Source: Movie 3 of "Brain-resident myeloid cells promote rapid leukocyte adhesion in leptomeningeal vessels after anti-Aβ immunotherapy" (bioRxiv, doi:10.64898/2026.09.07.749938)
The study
The authors give anti-amyloid-β antibodies (aducanumab or lecanemab) or control IgG to APP/PS1 mice, which develop amyloid plaques, and follow microglia, plaques and blood vessels by two-photon imaging through cranial windows over somatosensory cortex, under isoflurane.

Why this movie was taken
It belongs to the set (Movies 1-3) on microglia near plaques in APP/PS1; Tmem119-tdTomato mice. Left panel: baseline; right panel: 1 week after aducanumab (10 mg/kg in the weekly experiment; dose not printed). Each panel is its own short time-lapse with a printed clock running from 0 to 7 min. White is most likely tdTomato in resident microglia and cyan methoxy-X04-labelled amyloid; the colours are not stated for this file. The panels appear to be the same region at two sessions. A yellow arrow in each panel is not explained. Some frames are repeats. Scale bar 20 µm.

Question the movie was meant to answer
How do microglia and plaques in this region look and behave over minutes at baseline, and how do they compare 1 week after aducanumab?

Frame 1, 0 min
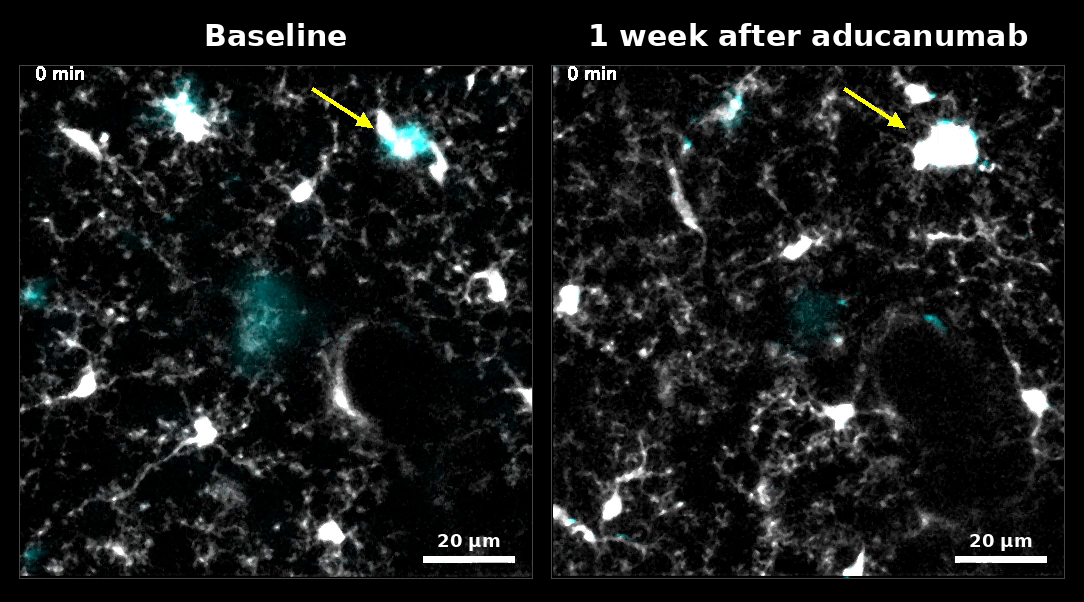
Resident microglia tile this cortex, each holding a small soma in place while fine branched processes sample the neuropil. In other APP/PS1 tissue, microglia touch diffuse plaques only with thin processes but cover fibrillar cores with enlarged ones (PMC11660520). Anti-amyloid antibodies can trigger Fc receptor-mediated uptake (PMC5009806), so the experiment asks whether aducanumab changes how microglia hold plaques.

At baseline, tdTomato microglia already respond selectively. Two compact methoxy-X04 deposits have bright cell bodies or thick processes pressed against them, including the arrowed plaque, whose amyloid is still largely exposed. A more diffuse deposit carries only a fine process mesh, and two small deposits at the tissue-field edge have no bright cell on them. One cell curves along a large dark oval, probably a blood vessel.

One week after aducanumab, a dense tdTomato mass about 14 by 10 µm occupies the arrowed site, with amyloid visible mainly at its rim. This suggests tight envelopment, though the saturated tdTomato would hide any amyloid inside. One edge deposit now has a compact bright cell body in its place, and the other corner has a thick tdTomato process with amyloid specks. The diffuse and second compact deposits look smaller or fainter, and the latter has lost its bright cluster. The bright vessel-hugging cell is also missing, so antibody effects and an imperfectly matched plane are both possible.

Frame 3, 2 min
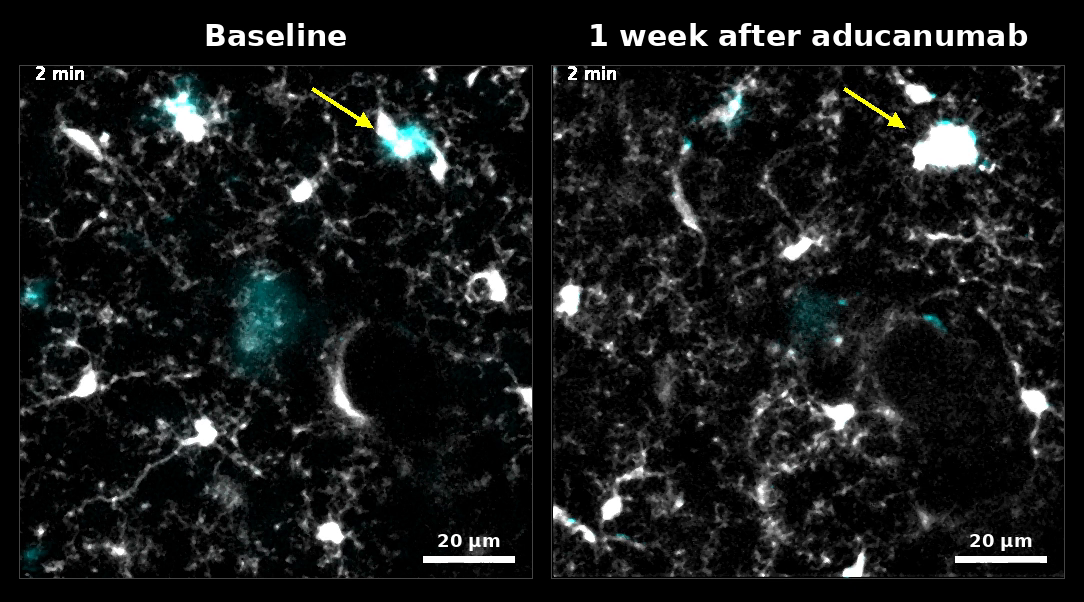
The microglia are now showing their two timescales: cell bodies stay anchored while the fine arbor rearranges within 2 min, probably through actin-driven extension and retraction of the tips. This occurs in both sessions, so surveillance persists a week after aducanumab. In the treated session, the ramified cell beside the probable vessel keeps its soma, its thick stems and the broad ring-like arbor it already had at 0 min, while thin branches inside and around that ring shift. At baseline, a microglia away from the compact plaques adds a faint lower arc, so its thick curved process comes close to encircling a dark space about 4 µm wide. That could be a phagocytic cup, but it contains no visible methoxy-X04; it may be a curled process, or a cell wrapped around a capillary. Another baseline microglia, between the field edge and the diffuse plaque, begins to pull back a thin process: its tip moves from about 12.5 to 10.7 µm from the soma.

The dense tdTomato mass at the arrowed plaque and its amyloid rim do not visibly change, and neither do the other deposits. The envelopment therefore looks like a stable state built over days. Some fine changes in the treated session may partly reflect a slight focus shift, since the vessel outline also fades.

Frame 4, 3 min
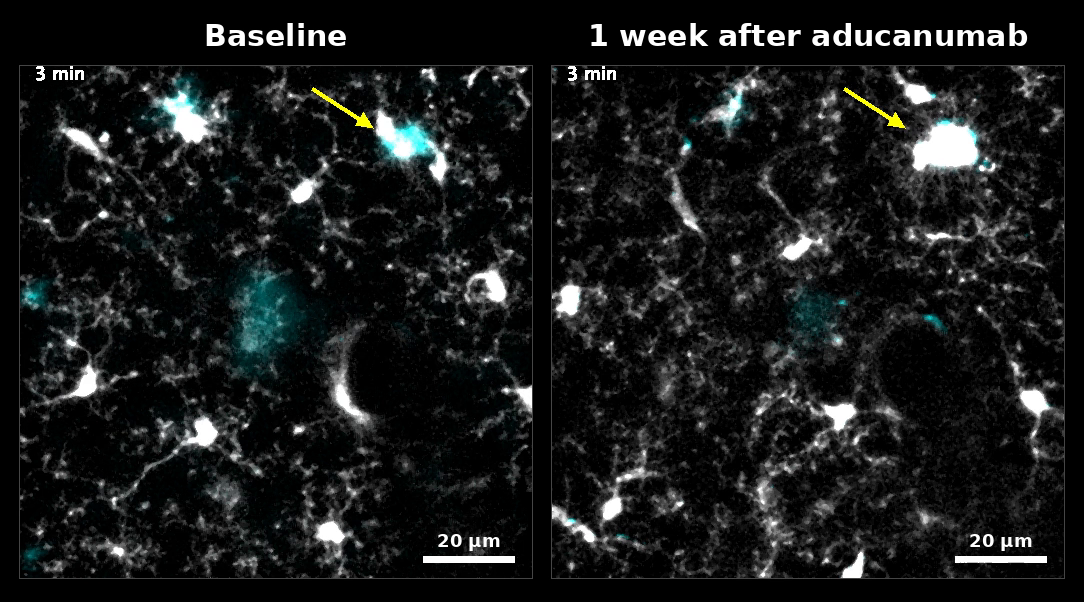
The microglia keep their somata and main stems fixed while fine processes turn over around them, in both sessions. At baseline, the thin process facing the diffuse plaque keeps withdrawing, its tip now about 9 µm from the soma and ending in a small bright knob. The same soma shows a clearer Y-shaped branch at its top, so one arbor loses reach on one side while another branch becomes clear. The microglia curved around the small dark space keeps its thick hook, but the faint lower arc blurs and weak tdTomato signal fills the gap. There is still no methoxy-X04 inside, so a phagocytic cup taking up amyloid gains no support.

After aducanumab, the ring-like arbor beside the vessel largely persists, with its interior clearer. At the arrowed plaque, the dense tdTomato mass and amyloid rim hold steady, but a halo of fine radial strands now shows below the mass and, equally, above it. Enveloping microglia may carry such fine processes. Their appearance on opposite sides at once, just as the vessel edge reappears, points more to a small depth shift than to growth. The diffuse deposit and its adjoining amyloid specks stay put, giving no sign of clearance over minutes.

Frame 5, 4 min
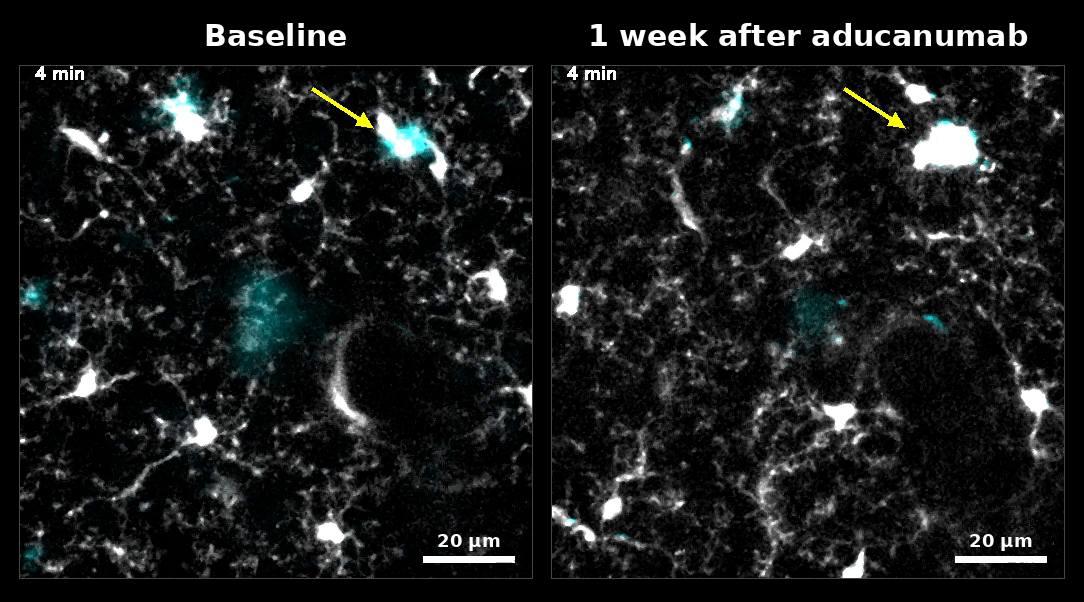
The microglia keep remodelling their fine arbors around fixed somata in both sessions, while the amyloid they contact stays put. At baseline, the process being withdrawn toward its soma is becoming thicker and brighter as it shortens to about 8 µm. Gain of signal near the base along with loss at the tip fits real retraction, because a process simply leaving focus would only fade. The microglia curved around the small dark space keeps its hook while the lower part of its loop breaks up further, so a curled process, or one partly leaving focus, remains likelier than completed engulfment. The cell flanking the arrowed plaque keeps the same thick arm against the amyloid, a stable contact beside arbors that change every minute.

After aducanumab, the halo of fine strands around the dense tdTomato mass falls back, above as well as below it. Such a brief, symmetric change fits thin processes passing through focus better than a burst of sampling. The mass, its amyloid rim and the diffuse deposit hold steady, again placing plaque remodelling on a timescale longer than minutes.

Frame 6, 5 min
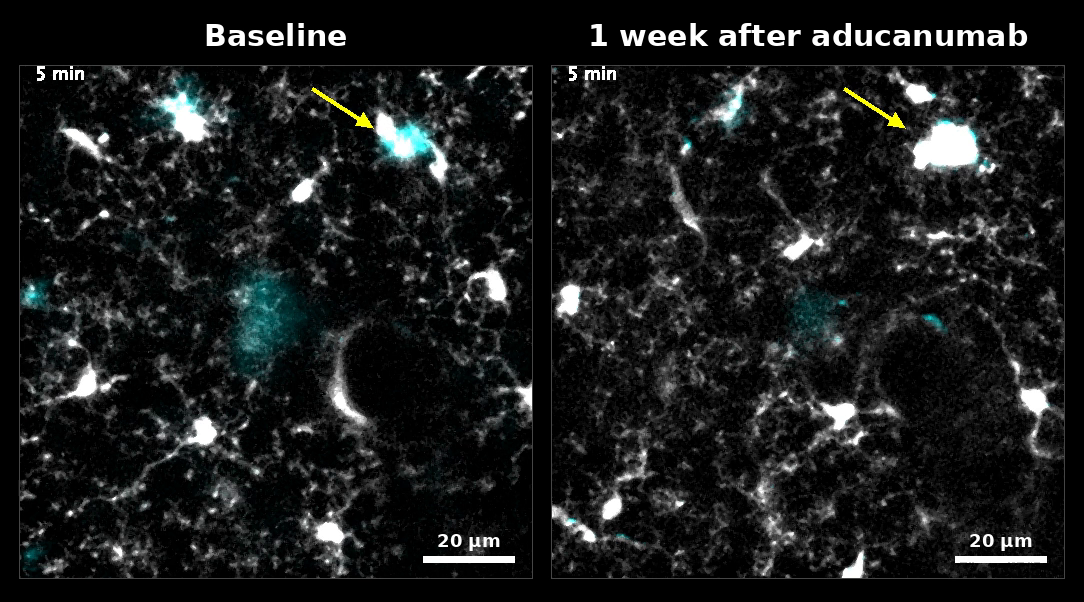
The clearest event at baseline is a microglia drawing a process back: the thin branch that pointed toward the diffuse plaque now reaches only about 6.5 µm from its soma, and its base swells into a bright bulb of roughly 6 µm². The material appears to move toward the cell rather than vanish, and the bulb holds no visible methoxy-X04, so this looks like retraction without amyloid cargo. At the diffuse plaque, the process mesh rearranges, with a brighter tdTomato knot on the edge facing away from the vessel and a brighter short process just below, while the deposit keeps its shape. This contact looks like ongoing sampling, with no visible removal. Another baseline microglia, beyond the vessel, has lengthened a stub beside its soma into an arched process about 5 µm long. Such arches form without detectable amyloid inside, so curled shape alone is poor evidence of phagocytosis.

After aducanumab, a microglia along the vessel bends its lower process into a hook, and the long looping branch of its neighbour fades. Fine motility therefore persists, while the tdTomato mass and amyloid rim at the arrowed plaque remain essentially unchanged.

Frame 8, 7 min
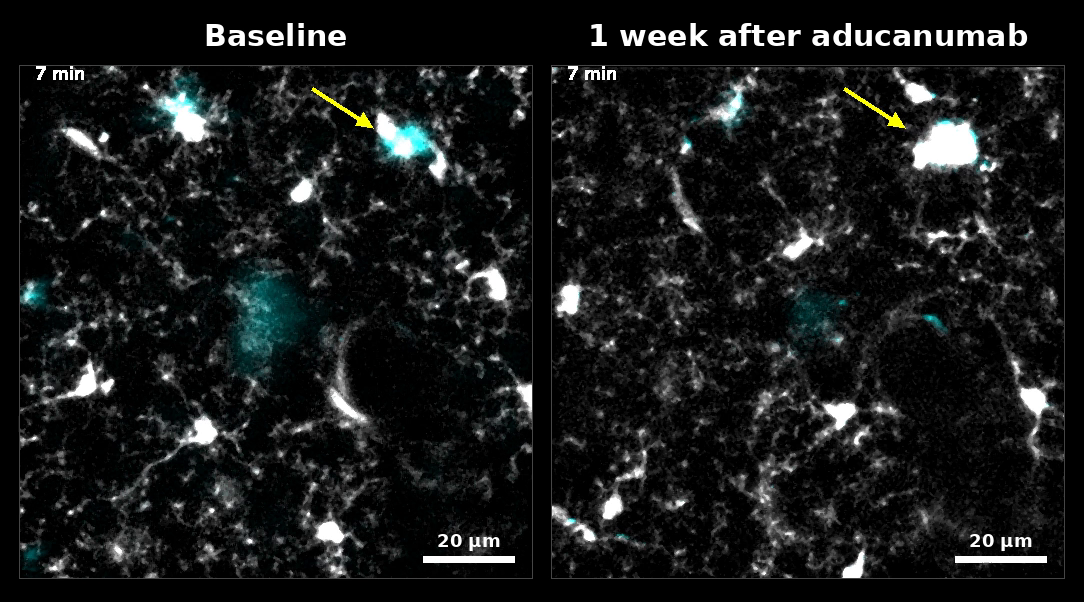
The baseline microglia that was withdrawing its process has now pulled nearly all of it in, leaving a bright bulb within about 4 µm of the soma. The tip has travelled roughly 8-9 µm in 7 min, about 1.2 µm/min. In other work, processes advancing on a laser injury moved at about 1.6-2.6 µm/min (PMC6513965), so this is an ordinary microglial speed. The arch on the cell beyond the vessel thins but stays present, again with no amyloid inside, and the knot on the diffuse plaque's edge also persists.

After aducanumab, the short process below the arrowed plaque, already branched at its end since the start, brightens at its upright prong while the small branch at its opposite end fades. By 7 min, beaded strands span the gap up to the dense tdTomato mass, but whether they belong to an enveloping cell or a neighbour is unclear. Beside the vessel, the microglia's hooked lower process shortens, so that bend was transient.

Every plaque keeps its shape, so seven minutes show surveillance but no visible amyloid removal. A methoxy-X04 crescent also sits steadily on the treated session's vessel edge, possibly vascular amyloid. Baseline has a faint, equally steady trace at the same place, so I would not call it new deposition.

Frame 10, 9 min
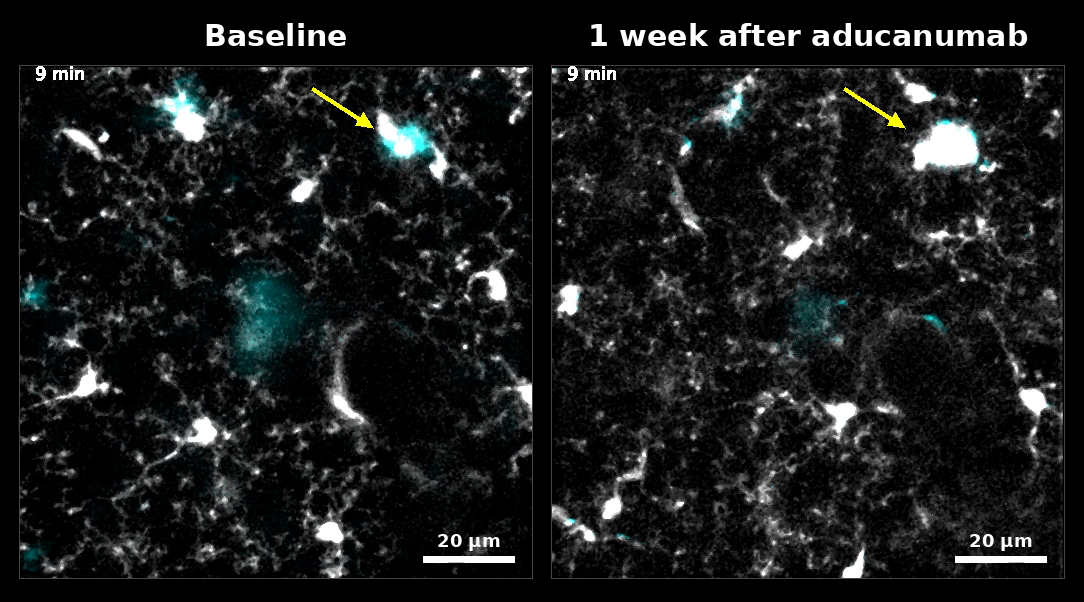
The microglia keep sampling at 9 min, with some branches persisting and others lost. After aducanumab, the upright prong of the short process below the arrowed plaque condenses into a bright knob, now at its brightest, while the strands spanning the gap to the dense tdTomato mass dim and the opposite end of the process almost disappears. That looks like redistribution within one branch, not growth toward the mass. On the near side of the vessel, the ramified cell loses its bright curled branch stepwise over two minutes, leaving fine loops below a fixed soma. Across the vessel, the microglia's lower process loses its bent tip and straightens, while its longer upper process persists. Local tip retraction probably contributes, but the treated session also grows hazier and one elongated cell body is dimmer than at the start, so faint losses are uncertain.

At baseline, the withdrawn process remains a bulb against its soma and does not re-extend as a continuous branch, although a small bright bead now lies just beyond it. The arch on the cell beyond the vessel curls again, with no amyloid inside. The plaques, envelopment and vessel-edge amyloid crescent hold steady, so there is still no visible clearance on this timescale.

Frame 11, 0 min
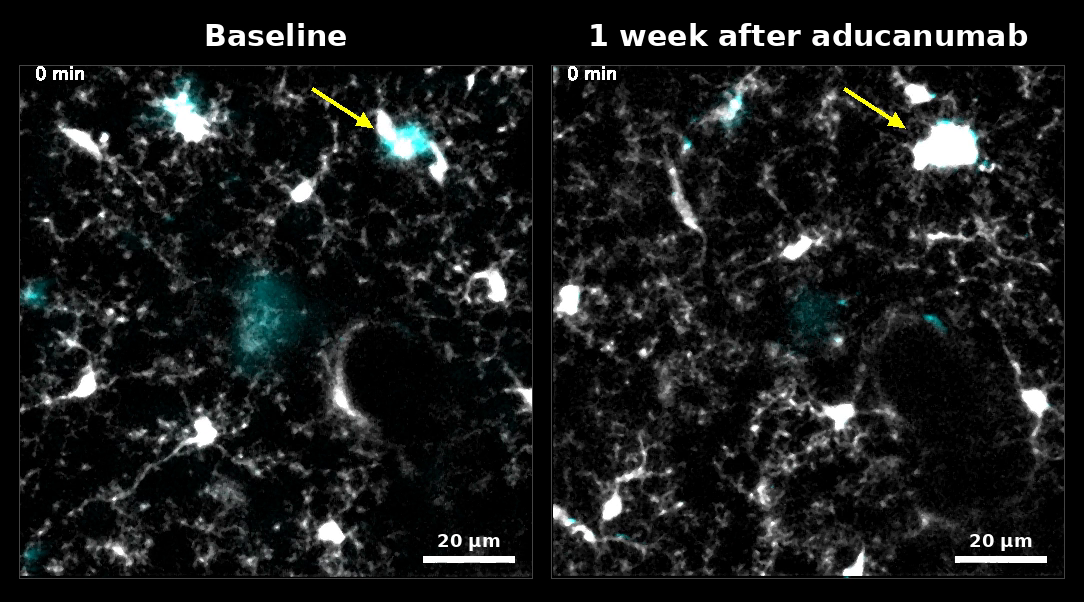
The clock has returned to 0 min, so the movie has restarted. The processes that seem to reappear are not regrowth, but setting the start against 9 min gives the net change. The microglia keep every soma in place while replacing much of their fine arbor: of the fine-process area seen at either end, only about a quarter at baseline and a third after aducanumab is shared. The clearest baseline loss is the process that starts about 12.5 µm long, facing the diffuse plaque, and ends as a bulb against its soma. The cell between the arrowed and diffuse plaques also starts with a long process that is much reduced by 9 min. After aducanumab, the ramified cell beside the vessel starts with more branches inside its ring-like arbor, and the cell nearest the diffuse plaque has thin opposed processes that later fade. Focus drift may exaggerate the fainter losses, since the vessel edge also blurs by 9 min.

The diffuse amyloid, the dense tdTomato mass with its rim, and the vessel-edge crescent match at both ends. Surveillance is therefore fast and local, whereas the between-session difference at the arrowed plaque must have arisen over hours to days.

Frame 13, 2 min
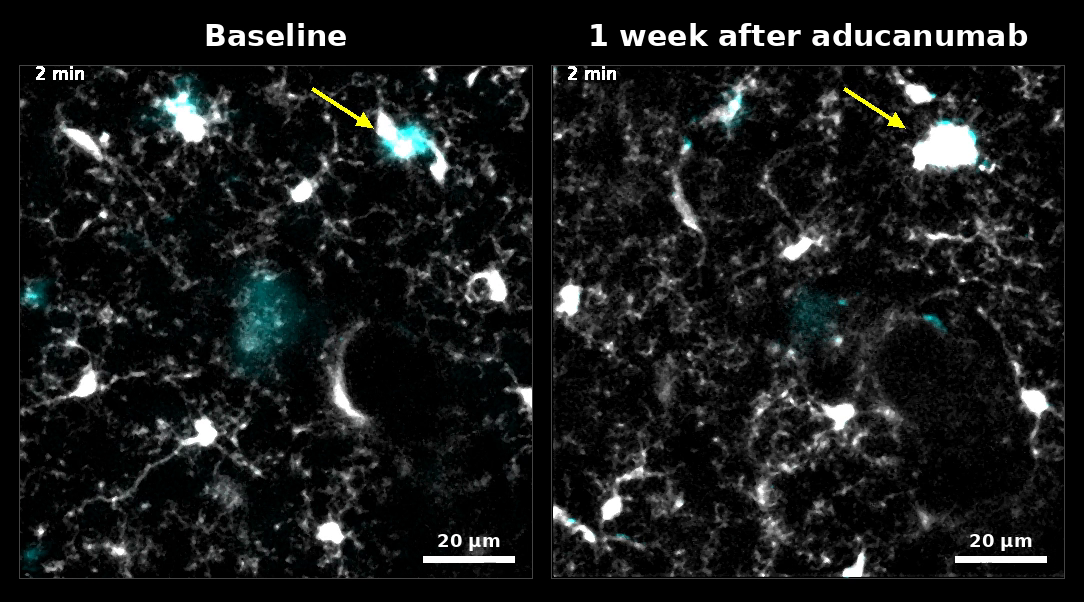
This second pass through the same 0-2 min is not an independent repeat, but it shows that the microglia rework their arbors branch by branch. After aducanumab, the ramified cell beside the vessel already has its broad ring at 0 min. Over the next 2 min it sharpens the upper arc and reshapes small loops inside, so a stable scaffold carries changing tips. The cell nearest the diffuse plaque dims its process toward the neuropil while its upper branch becomes clearer on the other side. Arbor may be redistributed rather than simply lost, though the vessel edge fades too, so focus contributes.

At baseline, the microglia curved around the dark space goes from an open hook to a nearly closed ring, still without visible methoxy-X04 inside. The thin process facing the diffuse plaque shortens slowly, by nearly 2 µm in 2 min. The arrowed envelopment and all the amyloid remain unchanged, so this fast remodelling brings no visible clearance.

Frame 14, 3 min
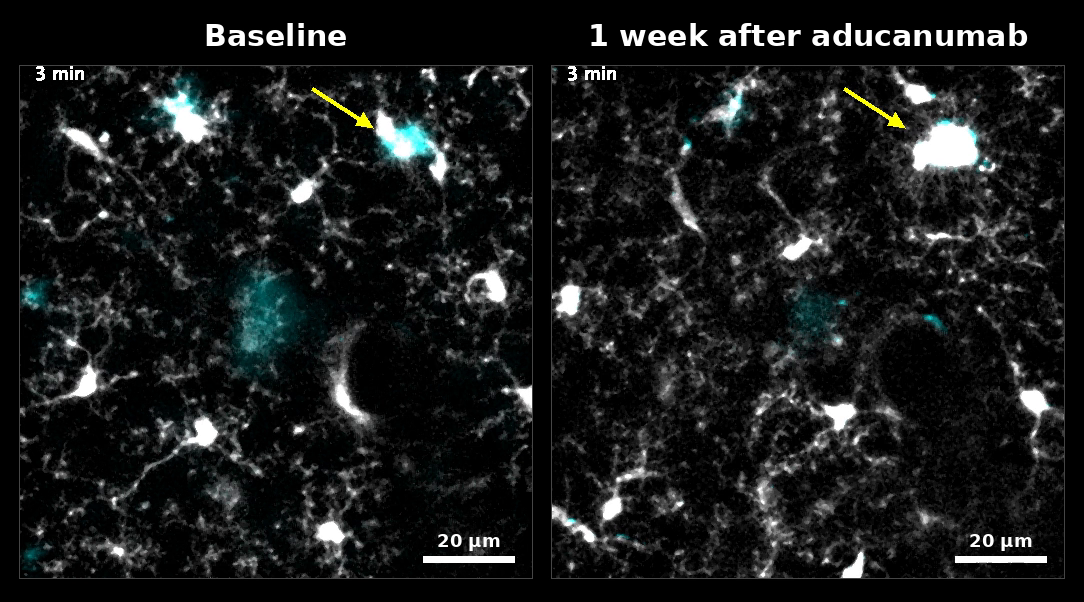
The microglia keep reshaping their thin branches around fixed somata, and this replay of 2-3 min shows where the ramified cell beside the treated vessel is remodelling. Its broad ring thins on the side away from the soma, while patchy signal below the soma joins into a beaded branch running to a bright knot, and a short hook sharpens on the vessel side. These simultaneous gains and losses fit redistribution of the arbor better than overall withdrawal.

At the diffuse plaque, a bright contact point on the edge facing this cell gives way to a short, branched process, while a neighbouring contact persists. The methoxy-X04 deposit keeps its shape, so the microglia probably probe it without visible removal.

The fine strands around the arrowed envelopment return as a radial halo, below the mass and above it alike. Enveloping cells may bear thin processes there, but strands appearing on opposite sides in one minute, just as the vessel wall sharpens, suggest a depth shift revealing existing processes rather than growth.

At baseline, by contrast, the thin process facing the diffuse plaque shortens by almost 2 µm and rounds at its tip, which is better evidence of true retraction.

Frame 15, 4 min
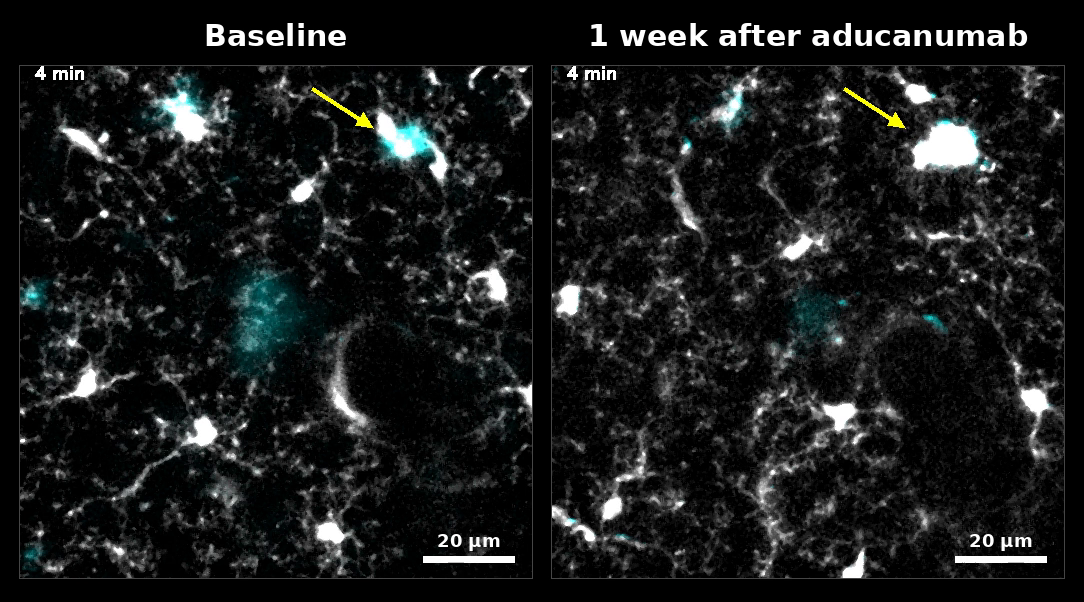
The microglia curved around the small dark space at baseline is losing the faint part of its loop rather than completing an engulfment. Over this replayed minute, the lower side breaks into scattered beads while the thick upper hook and soma stay put. The branched process on the soma's upper flank, present since the start, changes shape slightly. With no visible methoxy-X04 inside the loop, local remodelling or a small depth shift explains this better than uptake.

The neighbouring cell between the arrowed and diffuse plaques keeps the outer part of its long process, although a dim gap separates it from the thicker base. In the cell facing the diffuse plaque from the other side, the withdrawing process becomes a continuous, thicker strand about 8 µm long and brighter near the soma. That shows contraction of a branch already in view.

After aducanumab, the contact at the diffuse plaque returns to a compact bright spot. The amyloid and the arrowed envelopment do not visibly change, so this contact still looks like probing rather than removal.

